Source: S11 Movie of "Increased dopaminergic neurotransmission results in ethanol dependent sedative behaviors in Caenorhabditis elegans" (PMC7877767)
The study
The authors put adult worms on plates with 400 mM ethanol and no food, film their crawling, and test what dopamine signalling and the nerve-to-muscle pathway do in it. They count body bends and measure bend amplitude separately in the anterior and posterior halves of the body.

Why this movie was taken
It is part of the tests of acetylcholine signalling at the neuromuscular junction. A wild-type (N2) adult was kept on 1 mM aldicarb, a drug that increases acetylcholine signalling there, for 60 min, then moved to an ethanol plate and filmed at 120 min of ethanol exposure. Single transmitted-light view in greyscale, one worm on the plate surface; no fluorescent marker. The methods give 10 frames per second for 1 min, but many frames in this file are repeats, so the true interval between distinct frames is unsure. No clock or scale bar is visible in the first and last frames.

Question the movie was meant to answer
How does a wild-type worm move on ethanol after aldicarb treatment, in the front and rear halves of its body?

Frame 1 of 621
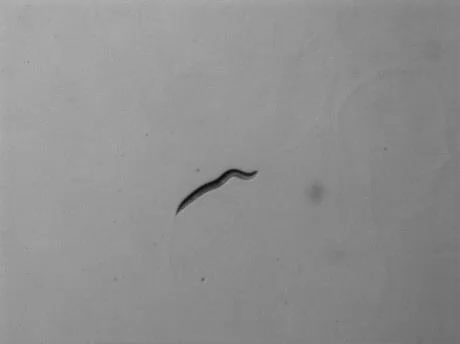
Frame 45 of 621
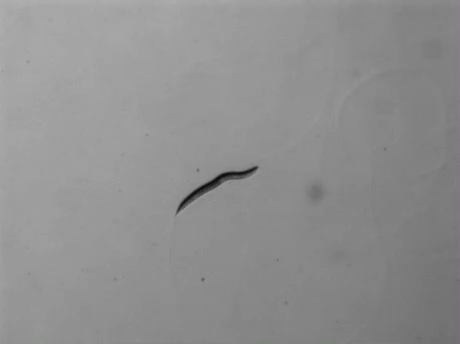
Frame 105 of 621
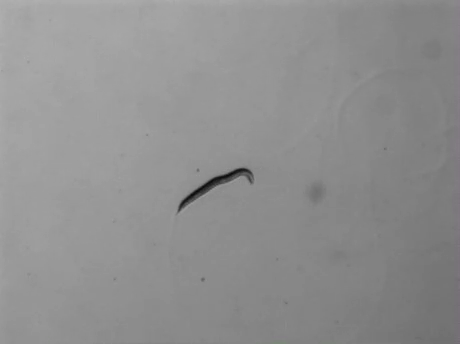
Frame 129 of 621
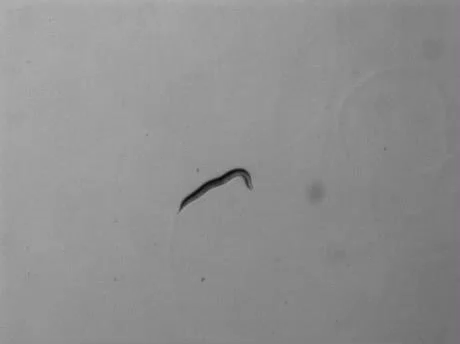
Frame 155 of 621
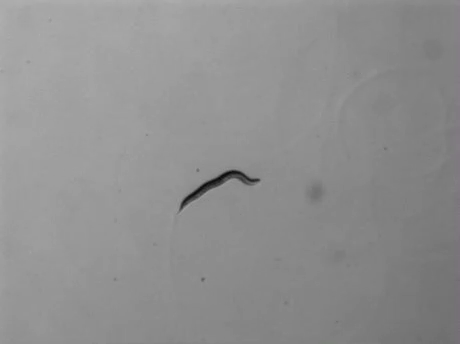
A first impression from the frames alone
Head bending appears to repeat a compound sequence: deep hook, weak opposite swing, shallow same-side hook, long opposite phase, deep hook. In the frames, deep hooks on one side peak near 124-129 and near 385, and another is still deepening at 619. Between the first two the order is: weak opposite swing (142-177), shallow same-side hook (195-212), long strong opposite phase with a partial release and re-tightening (259-301). Between the last two it is: weak opposite swing (413-424), shallow same-side hook (460), long opposite phase interrupted by a tip curl (485-555). The movie opens in an opposite phase that precedes the first deep hook. The notes treat the dropped half-cycles as separate failures, but the order looks repeated, so the head rhythm may be alternating strong and weak cycles (period doubling) or nesting a fast head-tip rhythm in a slower bending rhythm. This reading is inference. Only about two repeats exist, and repeated frames make the intervals unreliable.

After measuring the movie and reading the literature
A sedated worm's head bends repeat in order
In one sedated worm, the head goes through the same order of deep and shallow bends about two and a half times, and its small opposite swings die out just behind the head while the large ones travel further back.

What could not be tested comes first. The movie holds one worm and about 2.5 repeats, so locking cannot be separated statistically from chance: strict alternation of these amplitudes has p 0.26-0.41, and the full order appears in 0 of 5 other worms measured.

The order itself is real in this worm. After removing repeated frames and tracking the midline, head bends run deep (-91 degrees), weak opposite (+13), shallow same-side (-54), strong opposite (+55), deep (-96), weak (+18), shallow (-51), strong (+48), and a third deep hook closes the clip. Six of six matched events, including a partial release in each long opposite phase, recur after 222-266 file frames. The head trace matches itself at 252 frames (r 0.88) but not at 128 (r -0.05). Hook order survives 12 of 12 tracking settings; the weak swing shows only near the nose.

Along the body, the weak opposite swings die at 18% of length in two of two cases, while two of two complete strong ones reach 35-47%. Deep hook, weak swing and shallow hook therefore become one long body bend. The spectra give head peaks at 256 and 126 frames and a neck peak at 241, although direct counts are 4 head to 3 neck cycles. I favour fast head-casts nested in a slow body bend over one head oscillator alternating in strength.

Other movies give limited support. Head cycles outnumber neck cycles in 3 of 4 other measured sedated worms, but not in the fourth (S9 lower) nor in the single normal crawler, S1. S8 looks most alike by eye, yet its fast component reaches the midbody, so it is not confined to the head, and exactly one extra dip occurs in 4 of 7 intervals. S2 is irregular. S1 itself alternates mildly on one side (uncorrected p 0.015, one of many tests), so alternation is not a mark of the treatment.

The paper plots the front-rear mismatch, about 11 against 2 bends per minute (Fig 6), but I found no mention of order or timing. Kaplan et al. is closest: head-casts that stop before midbody, start at certain phases, and increase when the body bend slows. In Fouad et al. the tail is the faster part.

Seen: the repeated order and the spatial cut-off, in one worm. Untested: cause, neurons and locking. What is new is small: an unusually regular example, in a new drug state, of a known kind. Many longer recordings with true timestamps would settle it.

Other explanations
1. Period doubling of one head oscillator (about 15%). For: strong and weak cycles alternate; S1 also alternates mildly on one side (-76, -68, -82, -51, -93, -67, -98, -52, -78; lag-1 r -0.75, uncorrected p 0.015, one of many tests; head autocorrelation 0.80 at 132 vs 0.68 at 66; small 132-frame nose peak, 0.1). Against: S1's opposite side shows no significant alternation (r -0.22, p 0.40); S8 does not alternate in its prominent deep bends (r +0.34); in S11 the weak swings are spatially cut off.
2. Chance order in irregular casting (about 20%). For: the alternation falls to chance about one time in three, 0 of 5 other worms show the full order, S2 is irregular. Against: 6 of 6 matched events recur at similar lags, although these events are not independent of each other.
3. Passive or neural low-pass filtering by a stiff posterior (a contributor, not exclusive). For: curvature SD falls from about 4.7 at 0.1-0.2 to 1.7 at 0.4. Against: does not itself set the order.
4. Artefact of repeated frames or segmentation (under 3%): duplicates even, 12 of 12 settings keep the hook order.
The remaining few per cent: another distorted single wave, as S8 might be.

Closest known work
Nearest: PMC7014571 (Kaplan 2020, opened, passages read): about 1 Hz head-casts nested at specific phases of about 0.5 Hz propagated bends, ending before midbody, commoner when the body bend slows. Same: two speeds, spatial cut-off, slow state. What is left as new: one worm in an aldicarb + ethanol state, about ten times slower at nominal time, with an order repeated about 2.5 times where Kaplan describes intermittent episodes.
PMC5780042 (Fouad 2018, opened, passages read): head and tail at different frequencies after neck inhibition or damage. Differs: there the tail is faster.
PMC8560089 (Ji 2021, opened, keyword passages): relaxation oscillator; no strong-weak alternation in the passages returned.
PMC7877767 (source, opened): counts and amplitudes only.
PMC8626090 (NLP-12 head and body circuits; abstract opening only, a check, not opened).

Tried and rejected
Repeated-frame artefact: duplicates even. Segmentation: hook order stable, weak swing depends on measuring near the nose. Alternation permutation tests: not significant in S11; one uncorrected hit in S1 deep side, not its other side. Block shuffle: 6 orders, no power, reversed order also 0.82. S8 as a clean replicate: withdrawn, because its fast component reaches the midbody and only 4 of 7 intervals have exactly one extra dip. S5: different magnification and time base, by eye only. Seven literature searches, none returning period doubling in worm crawling. Not run: phase-locking surrogates, because 2.5 cycles cannot support them.

